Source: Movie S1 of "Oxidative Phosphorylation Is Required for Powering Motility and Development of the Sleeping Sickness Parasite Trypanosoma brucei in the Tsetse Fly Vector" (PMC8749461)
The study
The authors change or remove parts of the mitochondrial F1Fo-ATP synthase, or remove the mitochondrial DNA, in T. brucei. They ask how this affects differentiation from the mammalian bloodstream form to the insect (procyclic) form, and life in the tsetse fly.

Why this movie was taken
It is one of four example recordings of different cell lines. This one is WT/WTγ, the control line, in which one allele of the ATP synthase subunit γ was replaced with a wild-type copy. Stumpy bloodstream forms were induced to differentiate with cis-aconitate at 27°C, then kept in low-glucose SDM80 medium; this is day 6 after differentiation. Single-panel greyscale microscopy of a cell population, with no fluorescent marker described. No clock or scale bar is printed. The motility methods describe a 10× objective, 50 ms exposure and 20 s recordings, but it is not certain these apply to this file.

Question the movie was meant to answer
How, if at all, do cells of this line move at this time point?

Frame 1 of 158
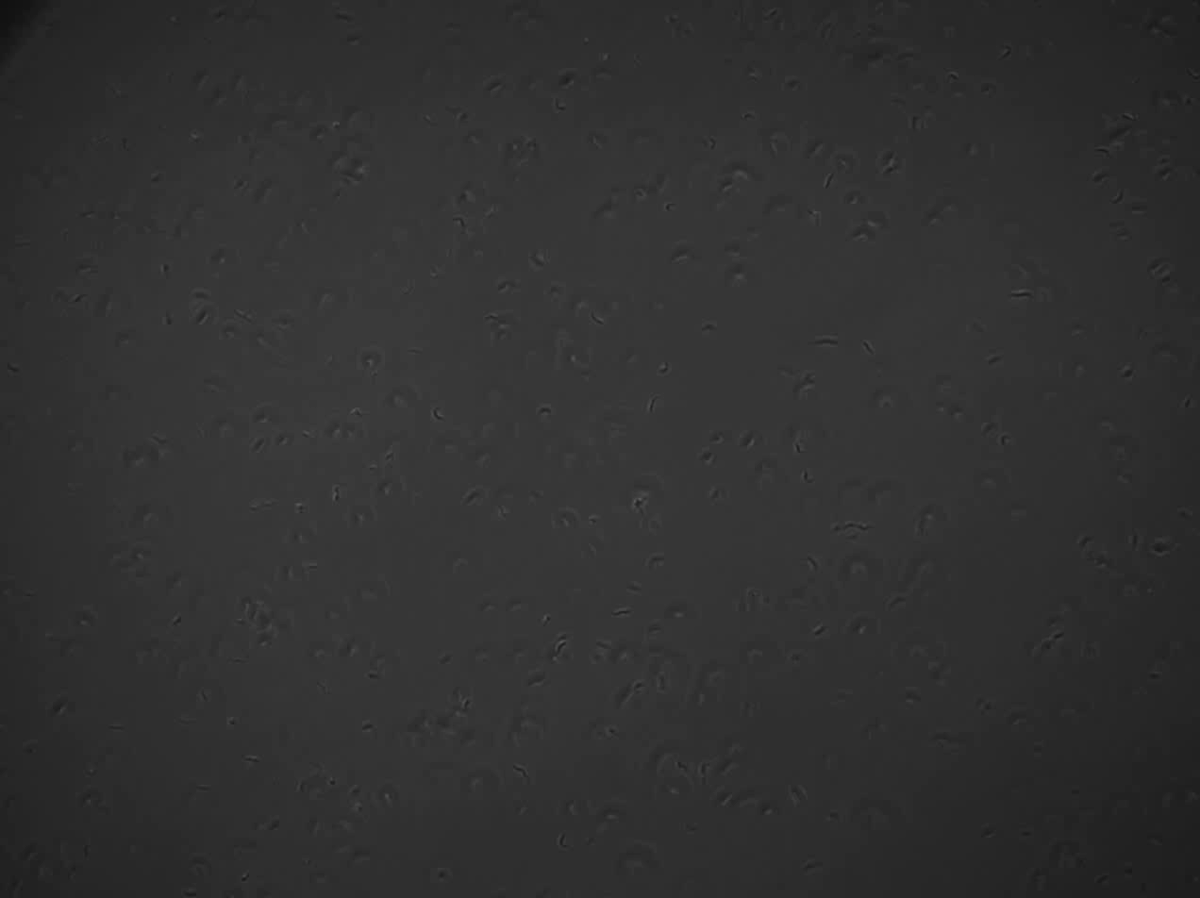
These are *Trypanosoma brucei* cells six days into the switch from stumpy bloodstream form to the insect procyclic form, in a control line with its γ subunit intact. Each trypanosome normally swims with a single flagellum attached along its body: dynein motors burn ATP to drive waves mainly from tip to base, which bend the cell and pull it forward, flagellar tip leading. In other work, bloodstream forms make their ATP largely by glycolysis and run the F1Fo-ATP synthase in reverse, hydrolysing ATP to keep up the mitochondrial membrane potential. Procyclic cells oxidise proline, and respiration supplies the proton gradient that lets the synthase make ATP. Low-glucose medium increases the reliance on that mitochondrial route, so motility is an indirect readout of whether cells are viable and energised.

The population is numerous and dispersed through the depth of the fluid, with sharp cells among blurred, ringed ones, plus a few small groups. Many in-focus cells are slender, and some are curved or S-shaped, as expected of flexible trypanosomes caught mid-beat, though a still cell can also be bent. The flagella are not resolved, and one frame cannot distinguish swimming from drifting or show that differentiation is complete; changes in bending and position must decide that.

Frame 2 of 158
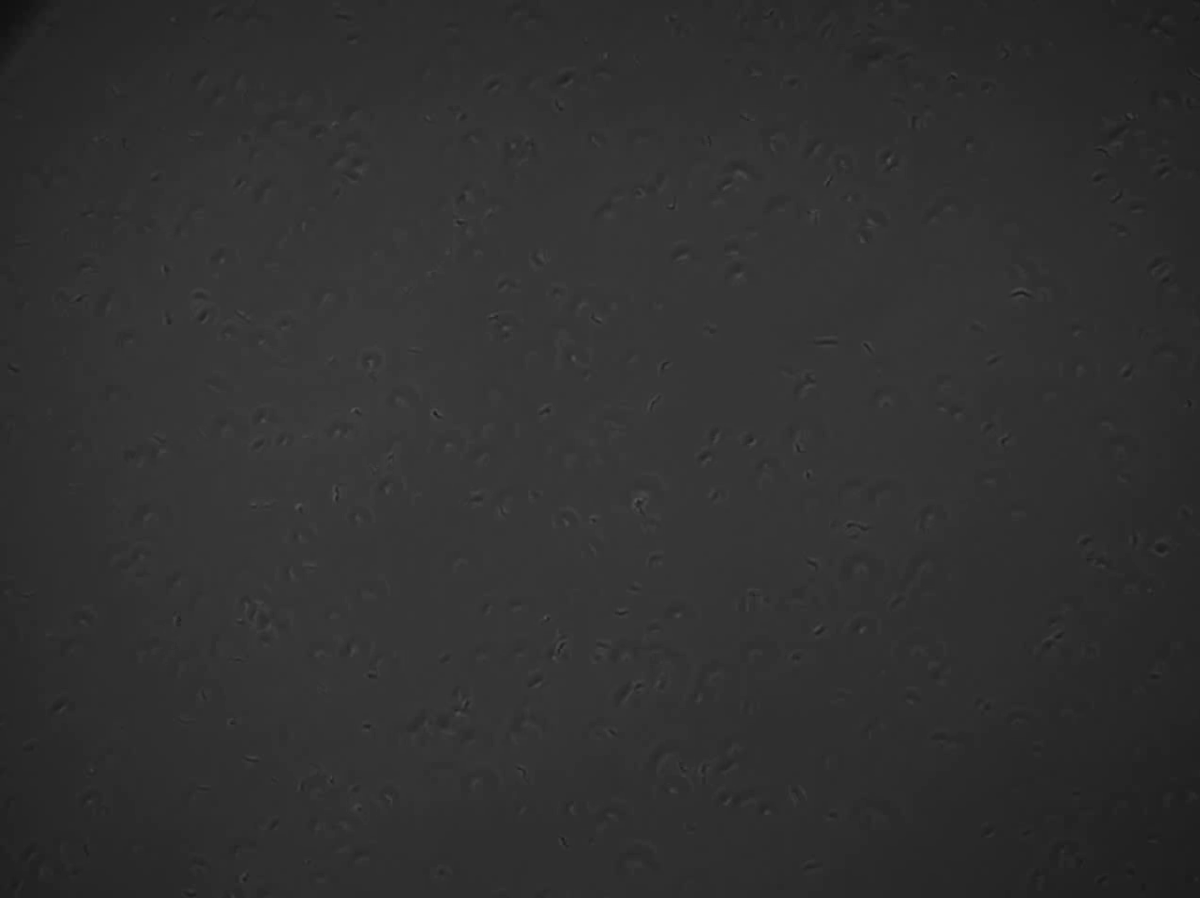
The trypanosomes are beating: individual cells change their bend between these two frames while staying close to where they were. One long, wavy cell re-forms into a hooked shape, a nearly straight one arches, and a tightly curved one becomes a compact spot. Neighbours change differently and the overall arrangement holds, so fluid flow would not explain this. Most likely, axonemal dynein is hydrolysing ATP to send waves along the attached flagellum, and the body bends with it. A cell rolling or tipping out of the plane could mimic some of these changes, especially the compact spot.

Net travel is small over this one step, as expected over a short interval, so it does not yet show whether the cells swim persistently or mainly wriggle in place. Some cells, including a slender rod, barely change, but one step cannot show that they are immotile. The bending means at least some cells have usable ATP; it does not reveal which pathway made it.

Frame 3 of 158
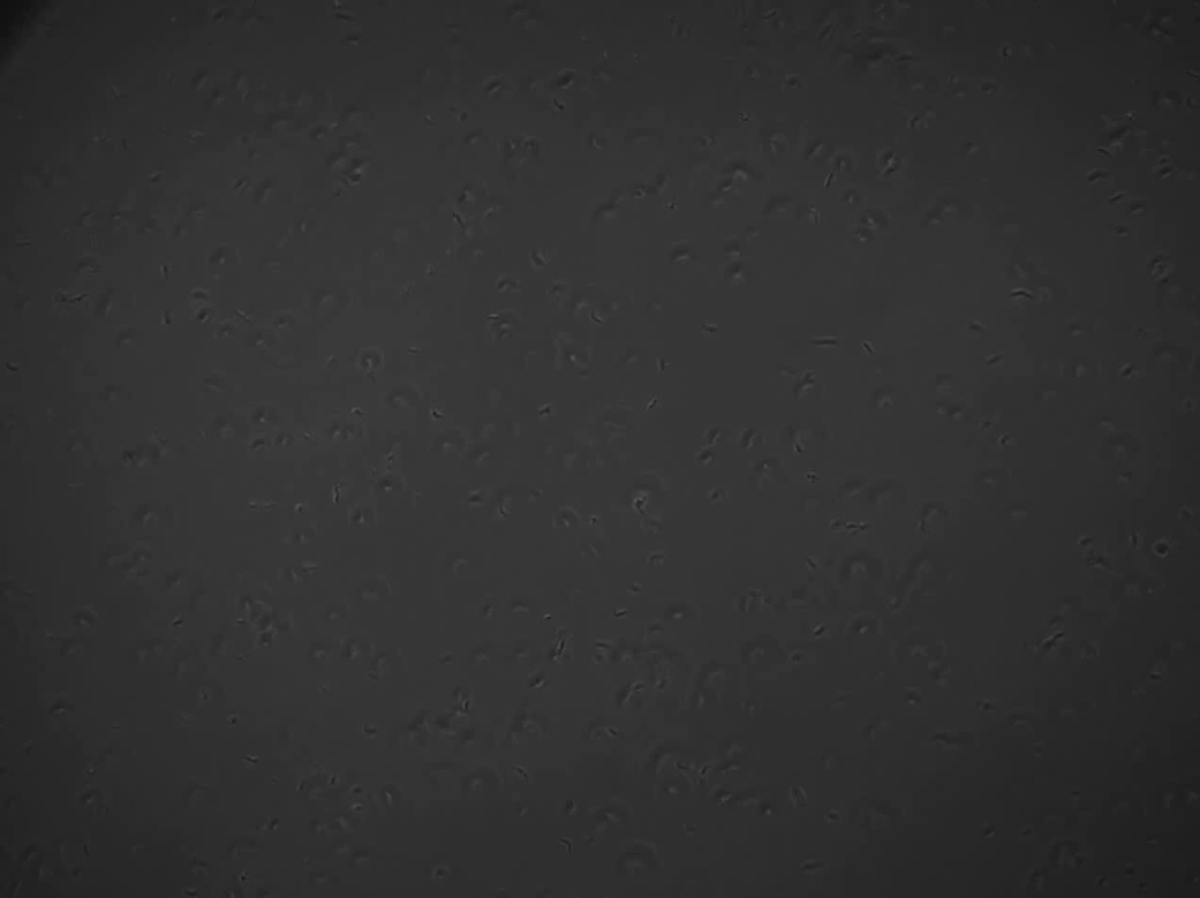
The trypanosomes keep beating, and several now straighten as well as curl, as expected if bends travel along the flagellum and relax behind. A hooked cell opens into a slender, nearly straight form, a gently S-shaped one becomes a short straight rod, and a long one exchanges its few broad bends for a tighter wave. A neighbour that was hooked is now a compact spot, through either tight bending or tipping toward the optical axis. Probably dynein activity is switching between sides of the axoneme, reversing the local curvature.

Most cells still hold their positions, so this interval shows bending without clear forward progress. A few sharp cells fade or blur, suggesting movement through the depth of the fluid, which lateral displacement would miss. Members of one small group also shift relative to each other. The slender rod noted earlier and a steady arched cell again barely change; they may be inactive, but two steps are too few to tell.

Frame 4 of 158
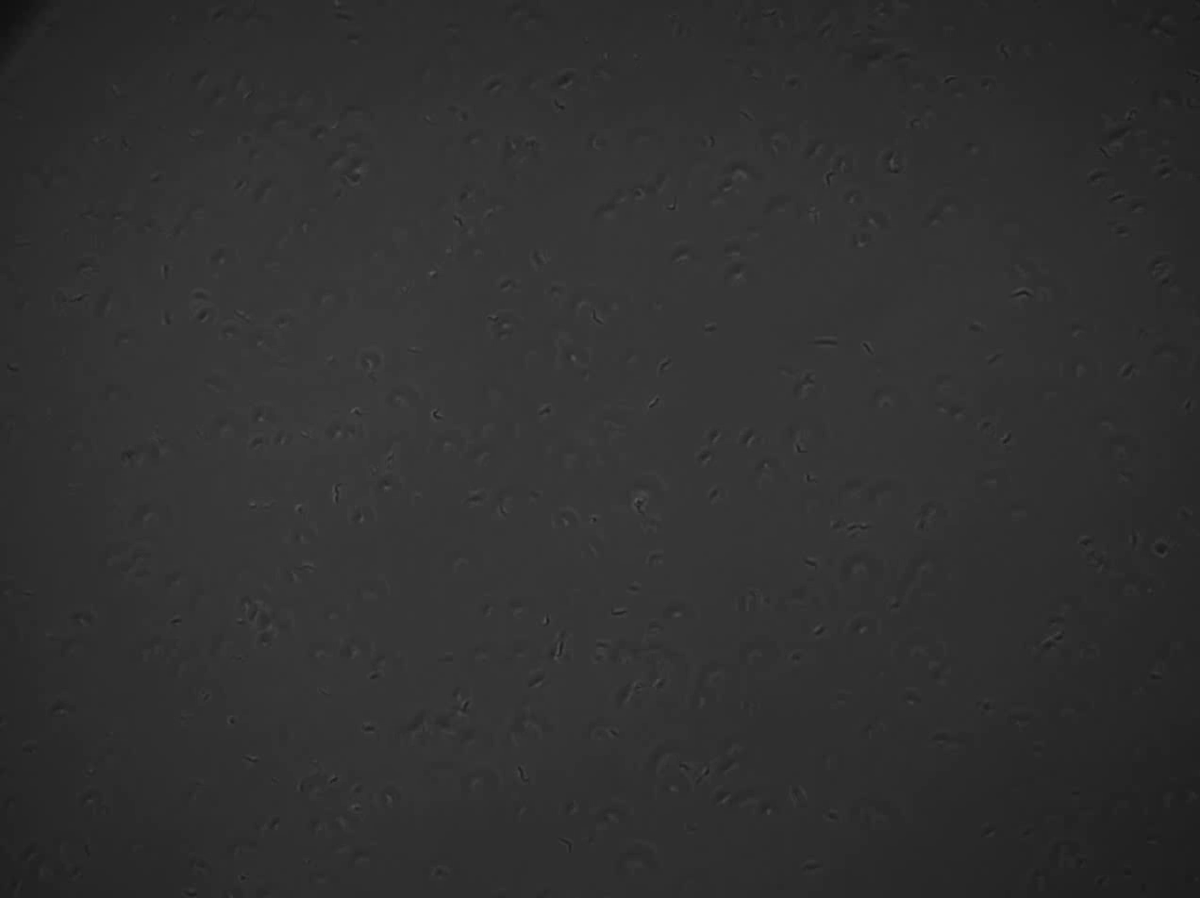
The trypanosomes are still beating, and this interval brings mostly renewed bending. A straight rod kinks, its neighbour curls into a U, two compact cells open into hooks, and another rod becomes wavy. The hooks re-form where the compact cells lay, so those cells were probably tightly bent or tipped on end, and not rounded up or dying. Neighbours are at different stages of the bend, as expected if each flagellum runs its own beat cycle without coordination between cells.

The broadly arched cell that had seemed steady now has a sharp central kink, so the earlier suggestion that it might be inactive is weakened; its beat may be slow or intermittent. The slender straight rod remains unchanged for a third step, making it the better candidate for a quiescent cell.

Most cells again keep their places, though a few come into focus, consistent with movement through the depth of the fluid. Vigorous bending without much net travel could reflect tumbling or bend reversals, but the interval is too short to exclude slow swimming.

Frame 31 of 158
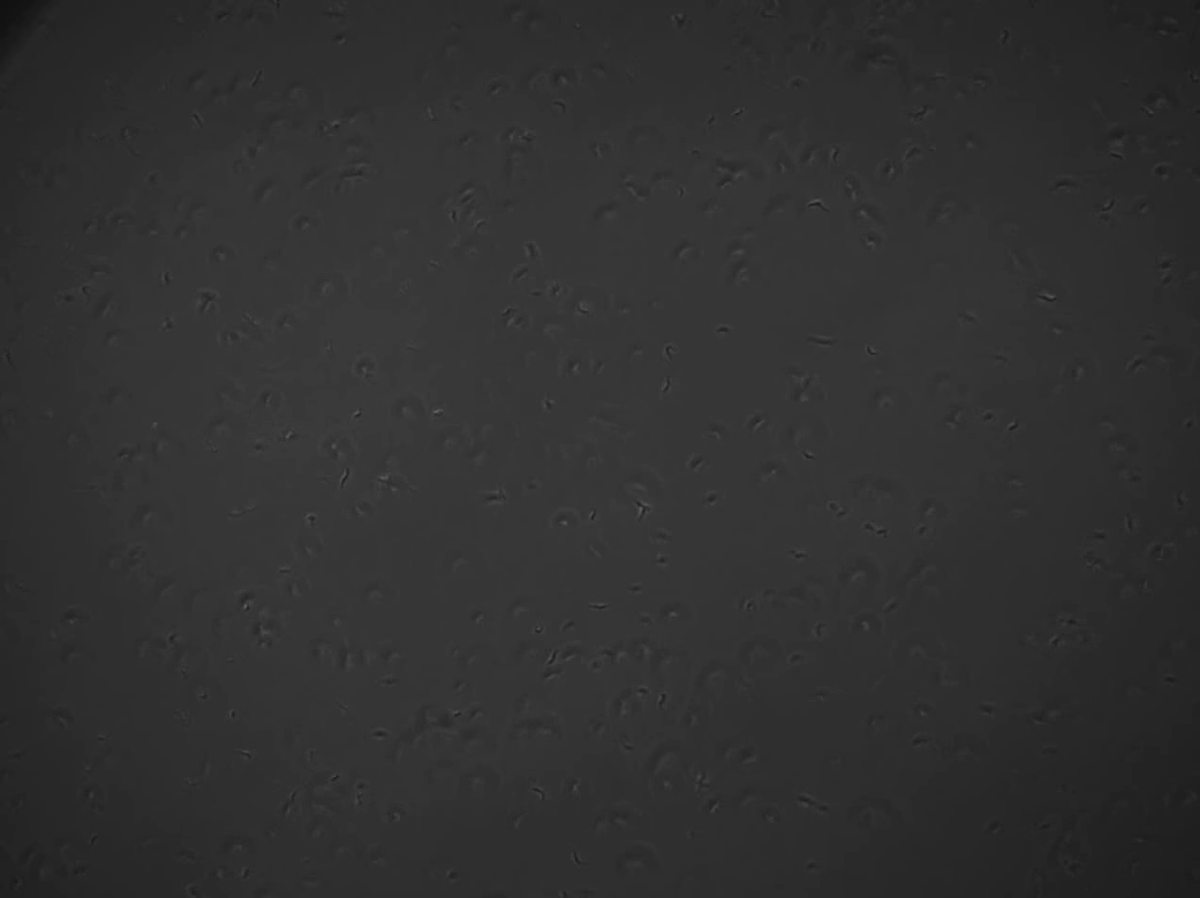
The trypanosomes are swimming: over this longer interval many sharp cells advance along nearly straight paths in all directions, bending as they go. The typical displacement of sharp cells that can be followed is about half a body length, and the fastest cover about one and a half. The cell that arched in the first frames has moved more than its own length. Near it in behaviour is a lower rod that hooks and re-straightens while advancing almost a body length. Blurred neighbours shift much less, and the paths share no direction, so individual flagella and not bulk flow are driving the cells. In other work, tip-to-base beating gives wild-type trypanosomes such persistent forward swimming [PMC9536576].

A minority bend repeatedly while staying close to their starting positions, so an active beat does not guarantee travel. Frequent beat reversal, which causes tumbling in other work, or local adhesion could hold them there.

A three-armed form is now distinct; it could be touching cells or a dividing one. The slender rod has tilted and crept only about a quarter of its length, so it is still the least active cell followed, but not wholly fixed. Sustained swimming implies continued ATP supply to dynein, but not its source.

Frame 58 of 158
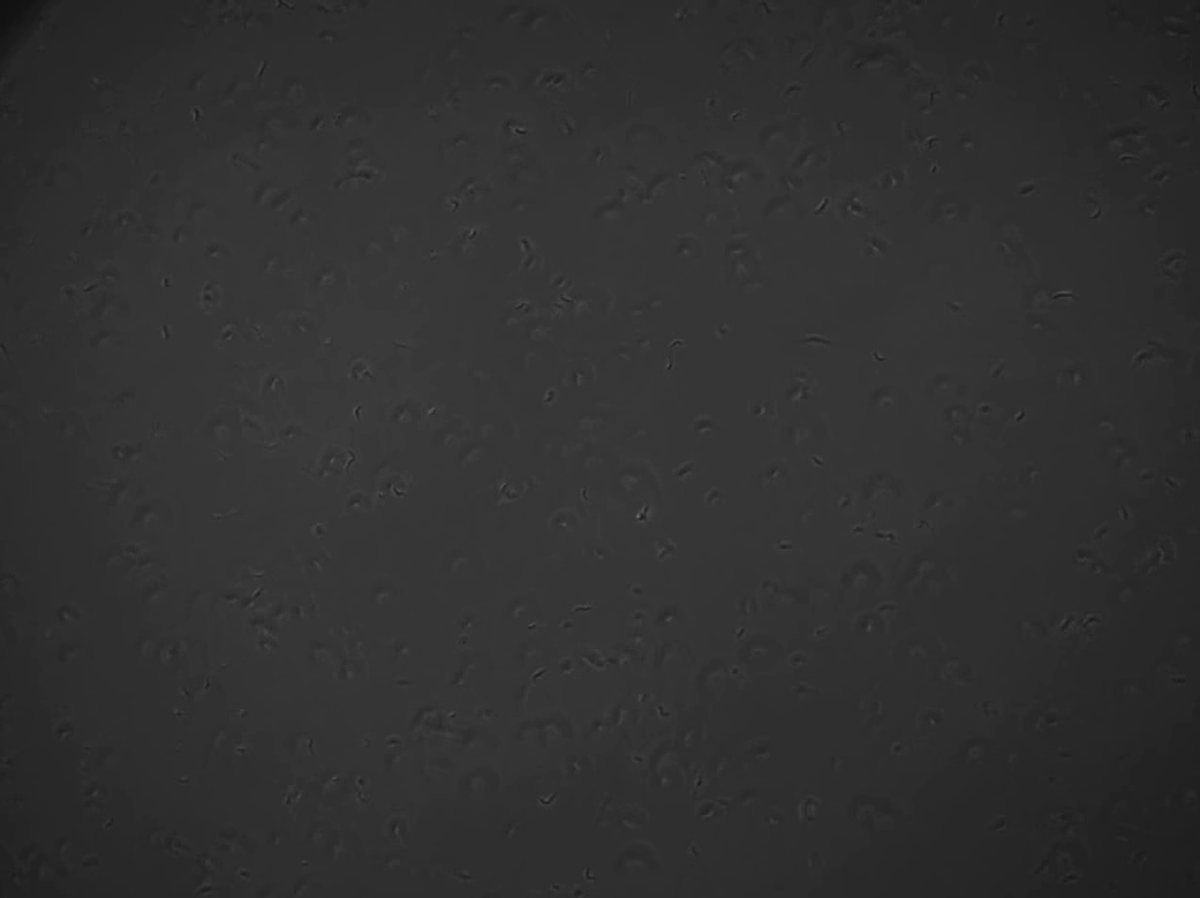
The trypanosomes keep swimming with no slowdown, so dynein's ATP supply has held. Sharp cells that can be followed again cover typically half a body length, similar to the previous interval, and most of those on the move keep nearly the same heading. That persistence points to sustained forward beating in many cells, with random jostling unlikely. Many blurred, ringed cells stay put, although some also travel, which again argues against bulk flow.

Bending and progress go together. Beside the loose row of cells, one passes from a hook through a wave to a straight rod within the latest few frames. It seems to be on the spot over so few frames, but it has advanced nearly a body length during this interval. Cells in small groups also curl and open while the groups persist, perhaps because neighbours or the surface hold them.

The three-armed form has become more compact and has turned by roughly 65 degrees without separating. Unequal thrust from its arms would turn it in this way, whether they belong to touching cells or to a dividing one. The slender rod has crept only slightly farther along its axis and now looks arched, so "quiescent" is too strong; it probably bends weakly.

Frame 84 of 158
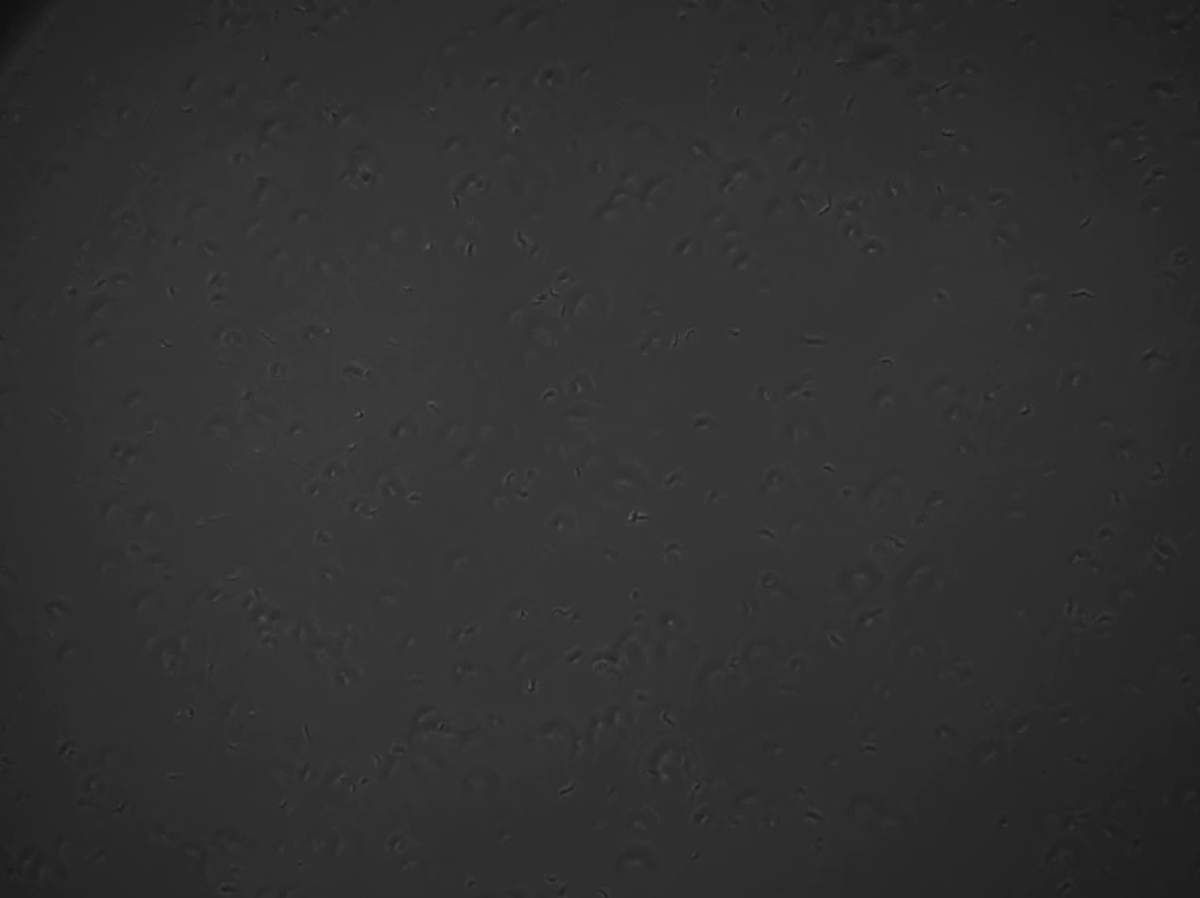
The trypanosomes are still swimming at about the midpoint of the recording at an unchanged pace, so flagellar dynein still has usable ATP. Travelling cells largely hold the headings they had before, most turning by only a few degrees, and the headings differ from cell to cell. Persistent swimming is therefore common among the sharp cells, while a minority keep bending without net progress.

The loose row of cells has partly broken up: some members are gone or out of focus, and an arched cell now lies among the remainder. That weakens the idea that neighbours hold all such cells firmly; this row was probably a chance or weak association. The bending cell beside it has continued in its earlier direction by about another body length.

The three-armed form has spread its arms again and turned by a further 55 degrees or so in the same sense, with little displacement. Its earlier compaction was therefore reversible bending or tilting and not progress through division, and its flagellar thrust seems to go mainly into rotation. The slender rod is straight again with almost no further shift, so its slight arch was probably a weak bend or roll; it remains the least active cell followed.

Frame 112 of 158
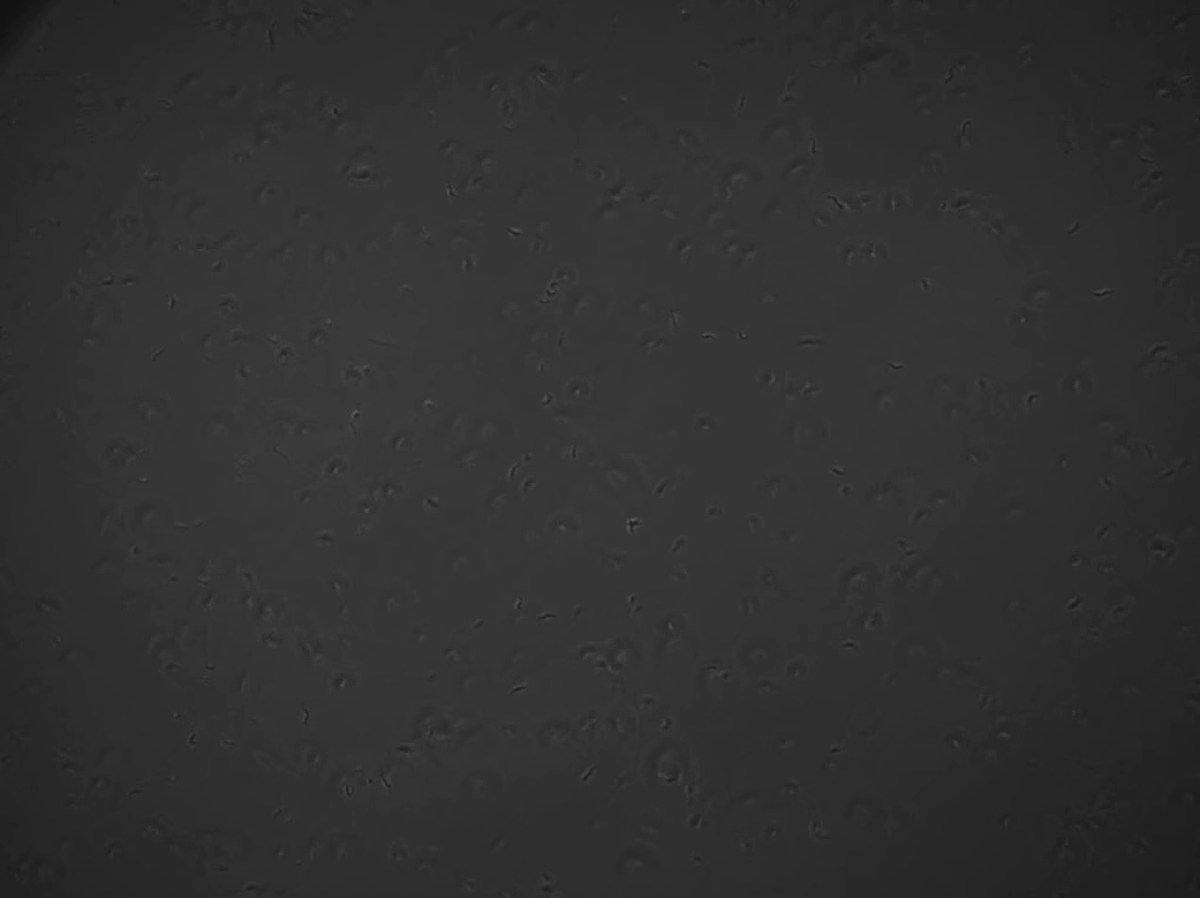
The trypanosomes are still swimming more than two-thirds of the way through the recording, with displacement over this interval like that before, so their dynein still has usable ATP. Most travelling cells keep their headings, and neighbours move in unrelated directions among blurred objects that largely stay put, as self-propelled swimmers would.

Below the three-armed form, one cell passes from a wave to a nearly straight rod, kinks, then relaxes into a shallow arch over the latest frames. It is the same cell that was bending beside the loose row, still moving in its original direction by roughly three-quarters of a body length over this interval. The repeated bends therefore accompany slow forward swimming and should not be read as wriggling on the spot. Nearby, two curved cells stay side by side and change little over the latest few frames, so bending is uneven across the population.

The three-armed form has stopped turning steadily, drawn in its arms and crept by about a third of a body length without separating, leaving touching or dividing cells possible. The slender rod kinked clearly partway through the interval and then straightened, while creeping along its axis by about a quarter of its length. It is therefore a weakly active cell, not a quiescent one.

